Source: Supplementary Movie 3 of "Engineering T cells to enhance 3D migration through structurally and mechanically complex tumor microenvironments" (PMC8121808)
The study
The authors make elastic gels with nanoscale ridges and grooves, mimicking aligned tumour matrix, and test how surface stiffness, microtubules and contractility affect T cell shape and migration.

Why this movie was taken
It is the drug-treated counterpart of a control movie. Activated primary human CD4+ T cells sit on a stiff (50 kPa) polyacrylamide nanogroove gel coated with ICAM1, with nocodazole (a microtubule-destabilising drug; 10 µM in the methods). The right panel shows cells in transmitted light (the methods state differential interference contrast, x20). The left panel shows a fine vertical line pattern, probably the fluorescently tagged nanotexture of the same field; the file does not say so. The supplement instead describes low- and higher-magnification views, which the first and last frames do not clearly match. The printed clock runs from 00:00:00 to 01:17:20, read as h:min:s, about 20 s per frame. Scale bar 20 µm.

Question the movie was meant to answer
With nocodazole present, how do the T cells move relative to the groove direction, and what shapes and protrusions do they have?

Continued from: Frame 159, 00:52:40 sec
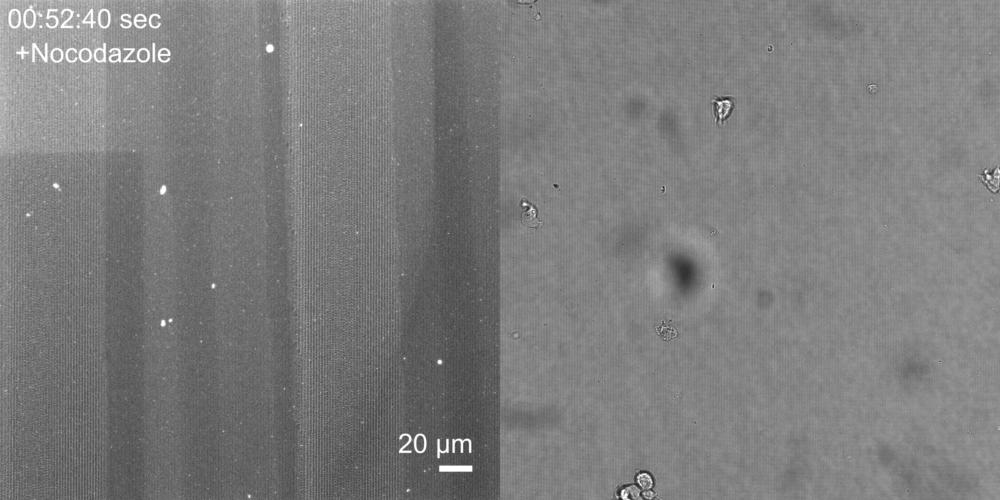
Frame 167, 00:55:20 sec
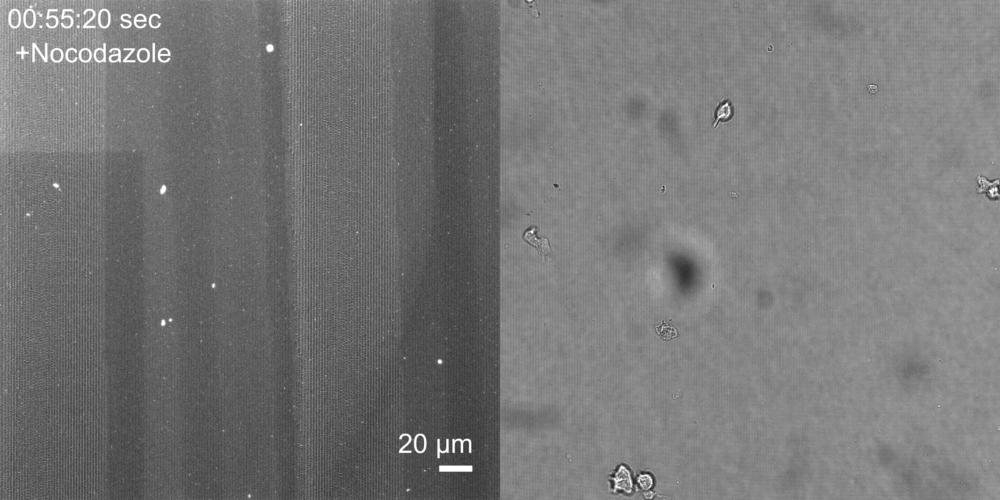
The nocodazole-treated T cells again show that a stable rear lets a cell travel, while a tail alone does not. The hooked cell near the field edge rounds up with its knob behind and a broad front, then crawls about 17 µm almost along the presumed groove axis (roughly 6 µm/min). By 55:20 it flattens into a thin body about 20 µm long, at some 40° to the grooves. It thus repeats its earlier stretch, probably as actin pushes a new front ahead of a rear still attached.

The post-split cell rounds, puts out a crosswise process by 53:40, then swings it round and ends as a teardrop with one thin tail, oblique to the grooves. It is more polarised than before but shifts only 2–3 µm, so protrusion and adhesion are probably not yet producing net traction.

At the lower edge, one of the clustered cells, or the knobbed-tail cell returning, becomes lumpy and pointed beside a rounded neighbour that holds still. The opposite-edge cell sprouts several lobes, and the granular cell remains inert.

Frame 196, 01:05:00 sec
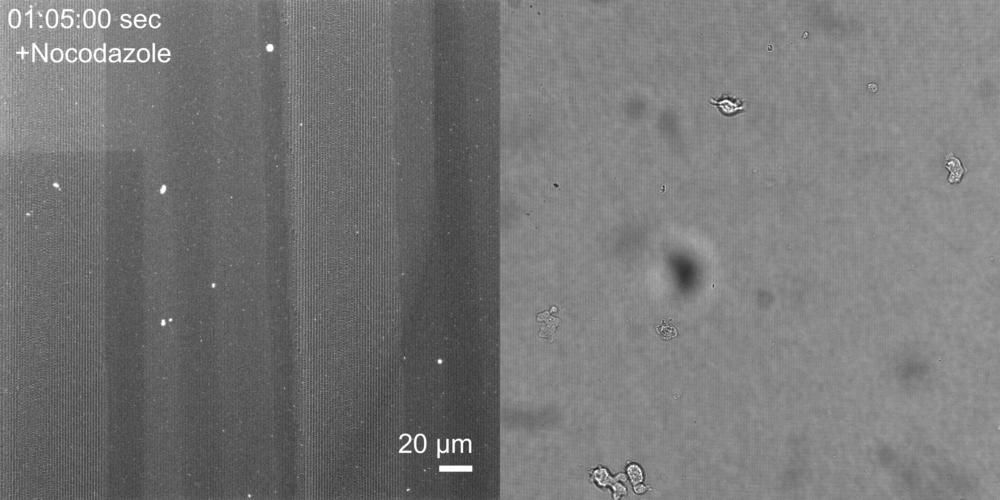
The nocodazole-treated T cells show again that a lasting rear sustains travel, and that body alignment and travel direction can come apart. The cell near the field edge covers about 50 µm mostly along the presumed groove axis (roughly 5 µm/min), swerving sideways by nearly 20 µm before coming most of the way back. Its knob stays behind while the body thins, rounds up and finally flattens, consistent with one front pushing against a uropod-like rear.

The opposite-edge cell moves mainly across the grooves, about 24 µm, after a crosswise stretch at 57:00. It then lengthens along the grooves by 01:01:40 and barely advances. Probably the ridges guide its spreading without yet supplying a dominant front.

The post-split cell loses its teardrop polarity: it becomes crescent-shaped, then by 01:03:20 holds processes on both sides, with only about 5 µm net travel. Opposing fronts have probably returned.

In the lower cluster, the lumpy cell stretches, then rounds up by 01:00:00, while its round neighbour later elongates along the grooves. The granular cell stays inert.

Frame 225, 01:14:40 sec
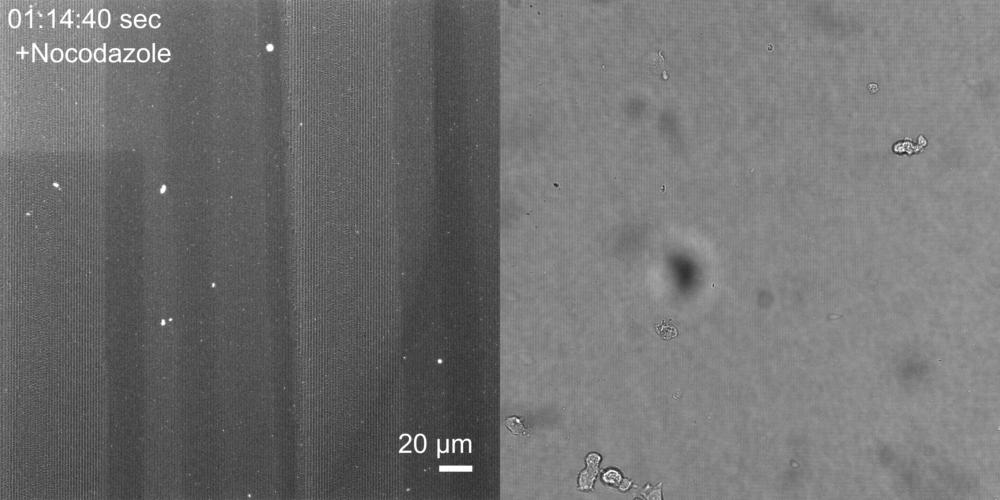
With nocodazole present, the long-stalled post-split cell finally establishes one front, so its failure to travel was not permanent damage. It holds opposing processes at 01:06:40. By about 01:09:20 it has pulled in one side, and the body moves toward the processes it keeps. It then flattens from about 01:11:20, spreading finely fringed on that side, and has covered almost 50 µm by 01:14:40 (about 8–9 µm/min once under way), with a small knob newly formed behind. Probably contraction removed the losing side and the remaining protrusion became the front. The path lies nearly 60° off the presumed groove axis, turning along it only near the end, so regaining polarity does not guarantee guidance.

The cell near the field edge, its knob behind for most of the run, covers about 65 µm, mostly along the axis, compacting and stretching as it swerves sideways. The opposite-edge cell becomes multi-lobed, then stretches crosswise and shifts about 30 µm, mainly across the grooves, so its earlier alignment was temporary.

In the lower cluster, one cell elongates along the grooves with little travel. The granular cell stays inert.

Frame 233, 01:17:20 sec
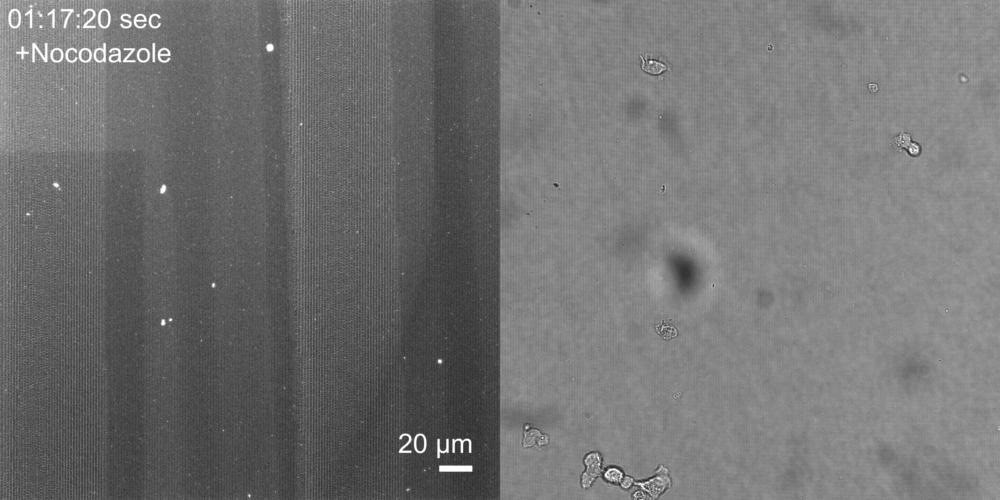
Nocodazole-treated T cells end the movie still polarising and reversing, with only loose guidance by the grooves. The post-split cell's run stops: it thickens from its flattened state by 01:15:40, then turns its body across the presumed groove axis with a thin process on one side, shifting only about 3 µm. Its regained front was therefore short-lived.

The opposite-edge cell contracts from its crosswise stretch into a round body by 01:15:40, then puts out a granular lobe on roughly the opposite side, again without net travel. Probably contraction clears one protrusion before another opens. The cell near the field edge moves about 14 µm, now more across than along the grooves, broadening with its knob behind. In the lower cluster, one cell spreads into view while its neighbours and the granular cell stay put.

Overall, motility and partial alignment coexist with unstable fronts; whether nocodazole causes that instability requires the control movie.

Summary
T cells crawl on ICAM1 by LFA-1 adhesion, actin-driven protrusion and myosin-driven rear retraction. These processes are inferred here from shape and movement. Nocodazole is expected to remove microtubules and raise RhoA-driven contractility, but neither was visible.

The cells started sparse and varied in shape (00:00). Many soon travelled at roughly 8–17 µm/min, and the early cluster dispersed in opposite directions along the grooves (by 06:00). One cell stretched to about 50 µm between two fronts (26:00) and left a small motile body, which rejoined the remnants (31:40–34:00). A cell with paired knobs kept them behind for almost 300 µm (to 49:20). Another lost its trailing knob, rounded and began blebbing (24:00–27:40), then crossed the field at up to 23 µm/min (34:00–45:40).

The post-split cell extended opposing processes and mostly stalled until one side withdrew and it ran almost 50 µm, mainly across the grooves, then stopped (01:17:20). Probably protrusions competed and contraction cleared the losers. One granular cell never travelled.

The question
The movie answers it partly. The groove axis is secure, because the same lines run under the cells. With nocodazole present, T cells remain motile in both directions along it: 8 of 13 long runs lay within 30° of the grooves, where chance would give about a third. The rest were oblique or crosswise (18:00, 27:40, 01:14:40), and individual cells changed heading. The sample is small.

Shapes alternate between compact, multi-lobed and stretched. Protrusions include broad fronts, thin processes and, in one cell, dense blebs; several cells trail knobs.

In the DMSO control movie, cells also travelled along, oblique to and across the grooves, so these two sparse movies do not show that nocodazole improves alignment, although the authors describe highly directed motility. Control cells often spread wide, thin, fringed sheets, broader than most fronts here, and I saw no densely blebbing cell in the control frames sampled. Distances use this movie's scale bar, which agrees with the control's groove spacing; the bar on the companion close-up movie of this field would roughly halve them.

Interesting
First, the post-split cell repeatedly extended opposing processes, stalling for tens of minutes before running. In dendritic cells, microtubule loss lets competing protrusions entangle or rupture the cell (PMC7265309). I am confident of the shapes, much less of the cause. Compare untreated cells and nocodazole washout with live actin and myosin reporters, and add a ROCK inhibitor.

Second, the blebbing cell was the fastest. Bleb-based movement is known in nocodazole-treated T cells (PMC2808253). Its paler lobe stayed behind, against rolling, but small particles drifted the same way at about 7–14 µm/min, so passive sliding may have helped; my confidence is moderate. Other cells crawled against this drift. Stop the flow, image membrane and actin at high speed, look for cortex-free blebs, and block LFA-1.

Third, knobs stayed at the rear while headings swerved, for about 40 minutes in one cell. That is unexpected, because uropods were only transient in nocodazole-treated T cells elsewhere (PMC2808253). I am fairly sure of the persistence, but not that the knobs are uropods rather than attached debris, or that the drug acted fully in these cells. Stain microtubules, label ezrin or CD44, and compare persistence with alignment on grooved and flat gels.

